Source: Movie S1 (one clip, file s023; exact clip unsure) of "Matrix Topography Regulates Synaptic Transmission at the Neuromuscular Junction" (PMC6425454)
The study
The authors grow mouse myotubes, from primary myoblasts or the C2C12 line, on Matrigel-coated poly(urethane acrylate) substrates that are flat or carry grooves 200 or 1600 nm wide. Mouse cortical neural stem cells, as neurospheres, are then plated on the myotubes and cultured with them for about 7 days. Control myotubes have no neural cells.

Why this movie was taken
It belongs to the functional tests, in which cultures are filmed while glutamate (an excitatory neurotransmitter) or curare (an acetylcholine receptor blocker) is added. It is a single-panel light-microscope view of a myotube layer, with no fluorescent marker. Videos were recorded at 30 fps; this file has 1804 frames, only about 270 distinct. A small stamp at top right of the first frame is not clearly readable. Cell source, groove width, drug, time of addition and presence of neural cells are not given for this file. No scale is given.

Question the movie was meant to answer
Does the culture move, where, and does any movement change during the recording?

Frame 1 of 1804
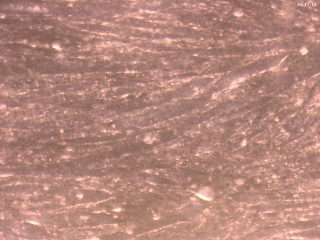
The culture is a dense sheet of skeletal myotubes, each a long multinucleate fibre made by fusion of many myoblasts. Most lie side by side along a shared axis, while one group veers obliquely and splays apart. Such alignment could come from substrate grooves or from crowding of neighbouring fibres, so it doesn't reveal the substrate. The small round refractile bodies scattered over the sheet are probably dead or loosely attached cells. No neurosphere or neurite can be identified, but without a marker, thin neurites could be hidden among the fibres.

In a working myotube, depolarization releases calcium from the sarcoplasmic reticulum, and myosin pulls on actin to shorten the fibre. If motor-type neurons have formed contacts, glutamate should make them fire and release acetylcholine, which opens nicotinic receptors on the myotube; curare would block that last step. Mature myotubes can also twitch spontaneously, so movement alone would not prove innervation. A change timed to a drug would be more informative, but this file gives neither drug nor timing.

For now the layer is confluent and its long fibres look continuous, without obvious retraction or tearing. Sarcomeres aren't resolved, and a single frame cannot distinguish resting from contracting fibres. Local, repeated shortening that drags neighbours and the attached bodies along would show contraction; a uniform shift would suggest stage or fluid movement.

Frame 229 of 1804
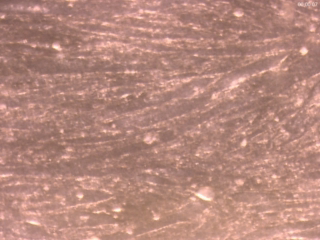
The myotubes appear mechanically quiet over these first seven seconds or so. The oblique bundle, the forked end of its most prominent fibre and most of the round bodies keep their positions, and no fibre shortens or pulls its neighbours. What does move lies loose on or above the cells. A blurred body, probably a suspended dead or unfused cell, drifts over the fibres beyond the fork at roughly a third of its own width each second. A small bright body in the disordered patch beside the bundle slides slowly in nearly the same direction.

These bodies travel along a shared direction and don't recoil, while the fibres beneath them stay put, so slow flow of the medium explains the motion better than contraction. Sustained contracture is unlikely. A brief skeletal twitch, over within a fraction of a second, is harder to exclude.

The quiet could mean that the fibres receive no effective excitation, that acetylcholine receptors are blocked, or that the contractile apparatus is immature. These frames cannot separate those explanations.

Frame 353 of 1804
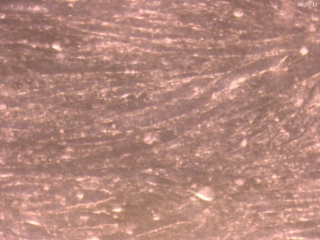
The myotube sheet stays mechanically quiet from about 7 to 11 s on the movie's clock. The oblique bundle, the forked fibre end and the attached round bodies keep their positions. Even in the disordered region beside the bundle, no fibre shortens or drags its neighbours; the clearest change there is a small bright body sliding slowly past the looped outline in the direction the bundle runs. The blurred body beyond the fork drifts nearly the same way, so both are probably carried by slow flow of the medium.

Repeated twitching large enough to shift a fibre's edges is now less likely, as is a fused, tetanus-like contraction. Rare or very small twitches could still be missed, because the file holds only about three fresh pictures per second.

Any calcium release in these fibres is therefore probably too weak, too brief or too local to move the sheet visibly. Stillness alone cannot distinguish absent nerve input from blocked receptors, nor either from immature contractile machinery.

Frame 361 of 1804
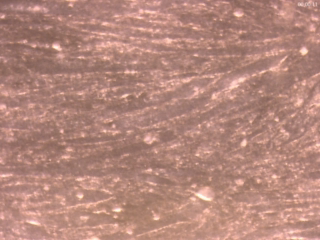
The myotubes show no movement across this quarter of a second, but the interval adds little, because the file essentially repeats one picture here. Among the parallel fibres beside the base of the oblique bundle, the unchanged edges and bodies therefore can't be taken as evidence that no twitch occurred.

The baseline still rests on the earlier comparisons, which showed no held contraction and no lasting shortening. The fibres are probably at resting tension, with too little calcium release to drive visible cross-bridge shortening, but nothing here shows whether excitation is absent or blocked.

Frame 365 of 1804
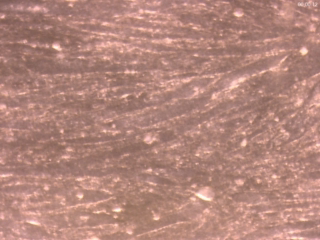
The myotubes stay at rest as the movie's clock passes from 11 to 12 s. In the region below the oblique bundle, the large rounded body, the smaller bodies around it and the neighbouring fibre edges keep their spacing. No fibre shortens or tugs on what lies against it. The light over the whole field has begun to dim, which changes contrast everywhere alike and isn't a response of the cells.

The two pictures compared are probably about 0.3 to 0.4 s apart, since the file refreshes only about three times a second. A large contraction still held at the second one would have displaced something, but a twitch could have risen and recovered between them. The quiet baseline is extended without being explained: the fibres could be unexcited, blocked at their acetylcholine receptors or too immature to shorten visibly. Calcium or electrical activity too weak to move the sheet would also go unseen in this unlabelled view.

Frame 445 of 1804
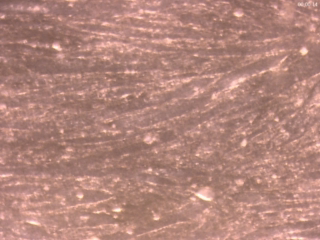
The myotube sheet remains at rest as the movie's clock runs from 12 to 14 s. The large rounded body below the oblique bundle, the smaller bodies around it and the nearby fibre edges keep the same spacing. No fibre shortens and recovers, and there is no gradual creep that would suggest tension building across the sheet.

The medium above the cells is not quite still. The blurred suspended body beyond the forked fibre end goes on drifting smoothly, and fainter bodies drift nearly the same way over the fibres below the bundle, without any sudden sweep. Light over the field stays about 2% dimmer than before, so something may have come near the light path, but no burst of flow marks a drug being pipetted in. A gentle addition, or one made before filming, would leave little trace, so this stretch can't be assigned to a before-drug or after-drug period. The fibres are probably still relaxed, although a brief, isolated twitch could have fallen between the moments compared.

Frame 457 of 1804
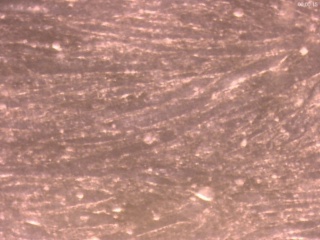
The myotubes show no visible contraction over this 0.4 s step, as the movie's clock passes from 14 to 15 s. Around the large rounded body, the small bodies beside it, the short fibre edges and the oblique fibres above all hold their spacing, and the slight change in grain carries nothing with it.

The quiet baseline now covers about 15 s. Spontaneously active myotube cultures often twitch about once a second or faster, so regular beating strong enough to drag neighbours is becoming unlikely in this field, though sparse or very small twitches could still have been missed between the moments compared. The fibres are probably relaxed, with calcium held in the sarcoplasmic reticulum and few cross-bridges cycling. Whether they lack excitation, have blocked receptors or cannot yet shorten visibly remains open, and only a change later in the recording would help separate these.

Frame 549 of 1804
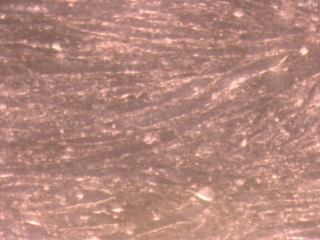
The myotubes remain at rest as the movie's clock runs from 15 to 18 s. At moments about half a second apart, the fibres between the oblique bundle and the large rounded body keep their spacing, and the small bodies on them are neither tugged nor carried along. The faint changes in grain come and go without direction, so they are not shortening.

The sheet also shows no slow creep or peeling, which suggests that the fibres stay anchored to the matrix under steady passive tension. If neurons were driving these fibres repeatedly, individual fibres or small groups would probably jerk at different times and pull on their neighbours. No such patch appears, so strong ongoing drive to fibres able to contract is unlikely here, though sparse twitches could fall between the moments compared. The cause of the quiet is still unresolved.

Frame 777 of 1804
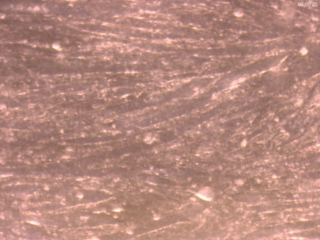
The myotubes stay mechanically quiet as the movie's clock runs from 18 to 25 s. Among the splayed fibres beside the oblique bundle and the parallel fibres below them, the attached round bodies keep their spacing, and no fibre edge bends, shortens or drags its neighbour. Faint blurred bodies drift smoothly over these fibres along the run of the bundle, and the one beyond the fork now moves at about half its early speed. The fibres below stay still, so the bodies are probably cells or debris suspended in slow flow.

Repeated twitching is unlikely here, although a single twitch could be missed. The stretch also argues against a held contracture, a gradual rise in tension, or fibres pulling loose from the matrix. The fibres show no swelling or rounding up, as might be expected if calcium overload were injuring them, although such damage often takes longer than seconds to appear. They are probably still relaxed, with resting calcium too low for visible cross-bridge shortening. Nothing in the sheet marks a change of state, so there is still no before-and-after contrast with which to test neural drive or receptor block.

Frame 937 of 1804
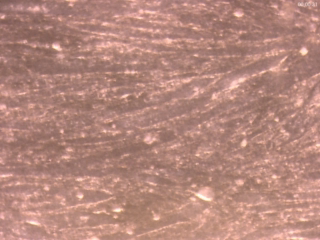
The myotubes remain at rest as the movie's clock runs from 25 to 31 s, just past the midpoint of the recording. In the disordered patch between the oblique bundle and the large rounded body, the fibre edges and attached bodies hold their spacing, with no shortening and no rebound. A faint, blurred body drifts across the patch during this stretch and briefly changes the texture of what lies beneath it. It passes over without moving the fibres, so it is probably suspended in the medium.

The record so far gives no sign of a steady rhythm in any fibre, and even weak regular beating should have stood out. What could still be hidden is mainly rare, irregular or very small twitches. Any excitation reaching these fibres is therefore probably sparse or fails to produce visible shortening. The stillness has not started or stopped at any point so far, so it gives no sign of a drug taking effect.

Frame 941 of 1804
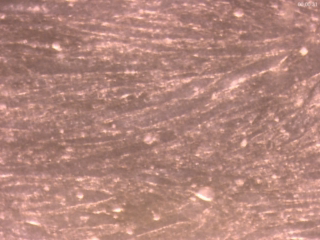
The myotubes stay at rest within the 31st second of the movie's clock. Between the oblique bundle and the large rounded body, the fibre edges, the attached small bodies and the large body itself keep their spacing. The light over the whole field is dimming and contrast rises slightly everywhere at once. A contraction would instead pull material along one fibre's axis and drag what is attached to it, so this is a change in illumination, perhaps from something held near the dish.

If it marks a hand or pipette at work, this is a possible moment for a drug to be added, but the frames don't show one. A large contraction held at this moment is unlikely; a brief twitch could have fallen between pictures, which refresh only about three times a second. The fibres are probably still at low resting calcium with few cross-bridges pulling, for reasons that remain open.

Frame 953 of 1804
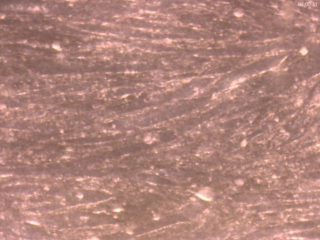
The myotubes remain mechanically quiet over this 0.4 s, with the movie's clock still at 31 s. Between the oblique bundle and the large rounded body, the fibre edges, the paler body beside the bundle and the attached small bodies keep their spacing. The field darkens further and contrast rises everywhere alike, so the change is one of illumination and carries no fibre with it.

The interval adds only one fresh picture. A contraction held at that moment would have displaced the edges, but a twitch that shortened a fibre and let it recoil within a few tenths of a second could be missed. The fibres are probably still relaxed, with calcium mostly held in the sarcoplasmic reticulum. If the dimming reflects someone working over the dish, no contraction has yet followed it. The stillness doesn't show whether nerve input is absent, receptors are blocked or the contractile machinery is immature.

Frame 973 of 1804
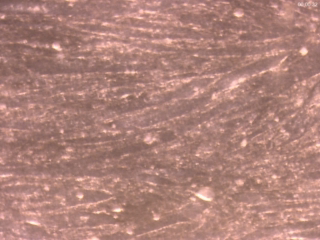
The myotubes remain at rest as the movie's clock passes from 31 to 32 s. Among the parallel fibres beyond the base of the oblique bundle, the short slanting fibre edge keeps its tip in place, and the attached round bodies around it hold their spacing. Fine contrast eases and then rises again as the field brightens and dims, in fibres and attached bodies alike and without moving them, so it is not shortening.

If that tip is a true fibre end, it would be a sensitive place to see contraction, because shortening adds up along a fibre and pulls hardest on its attachments. Its stillness suggests low active tension in this fibre, although firm anchorage to the matrix could hide a weak pull. The dimming is now the strongest so far and may mean that something is held over the dish, but the fibres show no answering contraction. The cause of the quiet is no clearer than before.

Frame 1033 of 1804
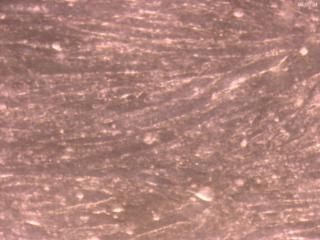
The myotubes remain at rest as the movie's clock runs from 32 to 34 s. Among the parallel fibres beyond the base of the oblique bundle, the slanting fibre edge keeps its tip in place, and the attached round bodies hold their spacing. No fibre shortens or draws in its neighbours.

Some of the loose material behaves differently. A loose body beyond the forked fibre end, which had barely moved for nearly twenty seconds, is nudged sideways by a fraction of its width, while the field is at its dimmest. The fibres and firmly attached bodies show no matching step. A small disturbance of the medium is therefore possible, as might follow a gentle addition of liquid, although shading of the light could also displace the image of a body that is out of focus.

The still fibre end argues against a slow build-up of tension or a held contraction. The fibres are probably still relaxed, with too little calcium release for visible shortening, and with no change in their state the recording cannot tell absent nerve input from blocked receptors or immature machinery.

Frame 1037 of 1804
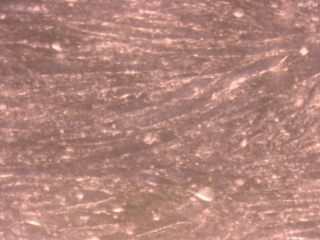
The myotubes remain at rest, with the movie's clock still at 34 s. Between the base of the oblique bundle and the parallel fibres beyond it, the pale clustered body on the sheet, the slanting fibre edge with its tip and the attached round bodies all hold their spacing. The field is brightening again and fine contrast falls slightly overall, with nothing carried along a fibre's axis, so the light is recovering and the fibres are not shortening.

The two pictures are probably about 0.4 s apart, so they argue against a contraction held at this moment but not against a brief twitch between them. If a drug went in while the field was dim, a strong excitatory response could begin within this time, and none is seen yet. The fibres are probably still relaxed at low resting calcium, and the reason for their quiet is no clearer than before.

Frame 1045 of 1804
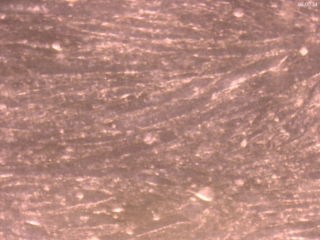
The myotubes remain at rest over this quarter of a second, with the movie's clock still at 34 s. In the disordered patch between the oblique bundle and the large rounded body, the fibre edges and the round bodies resting on them hold their spacing. The light keeps recovering and fine texture softens slightly across the field, with nothing carried along a fibre's axis, so this is illumination and not shortening.

A large contraction held through this interval would have left the sheet displaced, though a very brief or small twitch could have begun and recovered between the pictures compared. The fibres are probably still relaxed, with too little calcium release for visible cross-bridge shortening. The stillness adds to the quiet baseline without showing whether excitation is absent, receptors are blocked or the contractile machinery is immature.

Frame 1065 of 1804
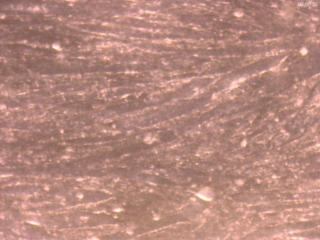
The myotubes stay at rest over this two-thirds of a second, as the movie's clock passes from 34 to 35 s. In the disordered patch beside the oblique bundle and down to the parallel fibres past the large rounded body, the fibre edges and the round bodies lying on them keep their spacing at moments about a third of a second apart. The light returns to its earlier level and fine texture softens with it, so the change isn't shortening.

The dimming thus lasted from about 31 to 35 s. In three sister recordings of the study, the light is also disturbed at about 30 to 35 s, so a hand or pipette over the dish, and perhaps a drug addition, is a reasonable guess for this moment. The fibres answered with no held contraction or rise in tension, while a brief twitch could have risen and recovered between pictures. They are probably still relaxed, and the recording still cannot separate missing excitation from blocked receptors or immature contractile machinery.

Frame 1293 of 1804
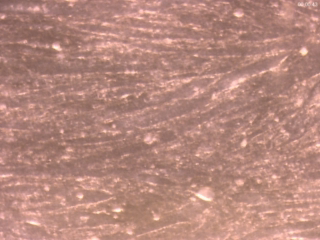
The myotubes remain mechanically quiet as the movie's clock runs from 35 to 43 s. The forked end of the prominent oblique fibre stays in place at moments about 1.3 s apart. The round body below the bundle and the parallel fibres above it also hold their positions relative to that end, so the fibre has neither shortened nor lost its grip on the matrix.

With this spacing, single twitches could have come and gone unseen, so the interval speaks mainly against a held contracture or a slow rise in tension. If glutamate had been added earlier and were driving neurons to fire for many seconds, some sampled moments would probably catch a connected, contractile fibre partly shortened; none does. The fibres are probably still relaxed at low resting calcium. With no active phase yet seen, their stillness can't be credited to curare, nor to missing innervation or immaturity.

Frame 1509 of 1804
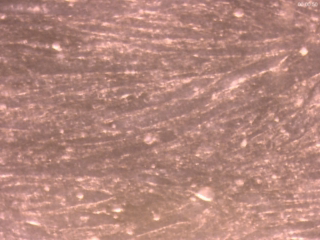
The myotubes remain at rest as the movie's clock runs from 43 to 50 s. In the disordered patch between the oblique bundle and the large rounded body, the short fibre edges, the small looped outline among them and the bodies lying on the sheet keep their spacing at moments 1.2 s apart. The forked fibre end also stays in place.

This interval again says little about single twitches, but it extends the record against sustained contraction or fibres losing their hold on the matrix. With most of the recording now quiet, a transition between active and silent states looks increasingly unlikely, although the last ten seconds remain to be seen. The fibres are probably relaxed at low resting calcium. If a drug was present, it was either added before filming or has produced no visible mechanical effect so far, so the stillness still doesn't identify its cause.

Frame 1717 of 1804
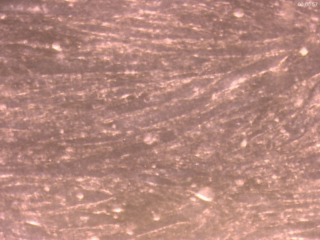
The myotube sheet remains at rest as the movie's clock runs from 50 to 57 s: the oblique bundle, its forked end, the large rounded body and the parallel fibres all hold their positions. In the disordered patch beside the bundle, the short fibre edges and looped outline stay in place too. Their contrast varies by only a few per cent, no more than the picture noise, and the field is slightly dimmer through most of this stretch, so the texture changes aren't evidence of twitching.

The body beyond the forked fibre end that had been drifting since the start has become sharper and nearly stopped. It has probably settled toward the cells, where the medium moves more slowly. It moves without recoil and draws no fibre with it, so it doesn't report contraction.

The fibres are probably still relaxed, with too little calcium release for visible shortening. No lasting change suggests a drug response, and rare twitches between pictures remain possible.

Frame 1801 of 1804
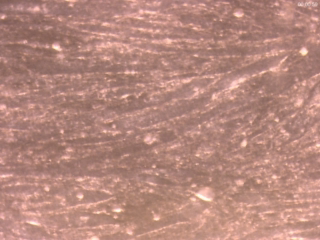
The myotube sheet ends the recording much as it began, with the fibres at rest as the movie's clock runs from 57 to 59 s. The forked end of the oblique fibre and the attached bodies around it hold their positions at moments about half a second apart. In the disordered patch beside the bundle, the looped outline and short fibre edges also stay put, with only noise-level changes in sharpness and no tug on the neighbouring body.

Over the minute, no sustained contraction, steady rhythm, sheet-wide twitching or lasting change of state was seen in the fibres, either before or after the light dimmed near 31 to 35 s. What moved were loose bodies, drifting over the fibres mostly along one direction, as slow flow of the medium would carry them. The fibres were probably mostly relaxed at low resting calcium. With no confirmed active phase, the movie alone cannot tell missing innervation from acetylcholine receptor block or immature contractile machinery; that would need the drug timing and a matched recording of the same culture.

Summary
The culture is a confluent sheet of multinucleate myotubes, mostly parallel, with one oblique, splayed bundle. In such fibres, depolarization releases calcium from the sarcoplasmic reticulum and myosin shortens the fibre. Motor-type input would trigger this through acetylcholine receptors, which curare blocks, although myotubes can also fire spontaneously. From 0 to 59 s on the movie's clock, the fibres showed no visible contraction. The forked oblique fibre end, the large rounded body and the parallel fibres kept their relative positions, apart from a slow, nearly uniform drift of the image far too small to see. No fibre beat rhythmically, whether early or late, and even weak regular twitching should have been detectable. What moved were loose bodies on or above the sheet. One drifted beyond the forked fibre end and slowed almost to a stop, a fainter one crossed the disordered patch, and others crept in nearly the same direction, probably carried by slow flow of the medium. The fibres were probably mostly relaxed at low resting calcium. Rare, brief twitches could have been missed.

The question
The movie answers the question in large part. The myotubes do not visibly move, and no contraction starts, stops or changes rhythm. Loose bodies do move, and the best followed slows steadily from the first seconds to the end; frames 49, 353, 777 and 1717 show its path beyond the fork. A small body in the disordered patch also slides during the first 15 s, so the changing texture there isn't evidence of twitching. Frames 1, 445, 1045 and 1801 show the bundle, its forked end and the large rounded body holding position. The light dims at about 11 to 15 s, most strongly at about 31 to 35 s, and faintly after 50 s. Three sister recordings also show light disturbances at about 30 to 35 s, so a drug may have been added then, but nothing here proves it. About three fresh pictures per second limit detection of isolated twitches. Without the drug or culture type, stillness cannot be assigned to curare, missing innervation or immaturity.

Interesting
1. The fibres stay still before and after the strongest dimming. In a coculture of human myotubes with rat spinal cord, glutamate raised twitching and myotubes without nerve did not contract (PMC7599749). Two sister fields contain fibres that appear to beat roughly once a second, so contraction can be seen in such files. This field may lack working contacts, or its fibres may be unable to shorten. Direct electrical stimulation, then acetylcholine, with a calcium indicator would separate these.

2. An oblique, splayed bundle interrupts the parallel sheet. That is clear, but its cause is not: fibres may have lost guidance locally or been diverted by crowding during fusion. Mapping fibre angle on flat, 200 nm and 1600 nm substrates, with time-lapse through fusion, would separate these.

3. Most rounded bodies hold position, but several drift, and one slows and sharpens as if settling onto the sheet. Whether they are dead cells, unfused myoblasts or neural cells is unknown. A viability dye with Pax7, MyoD and neural markers would identify them, and beads in the medium would show whether flow alone moves them.

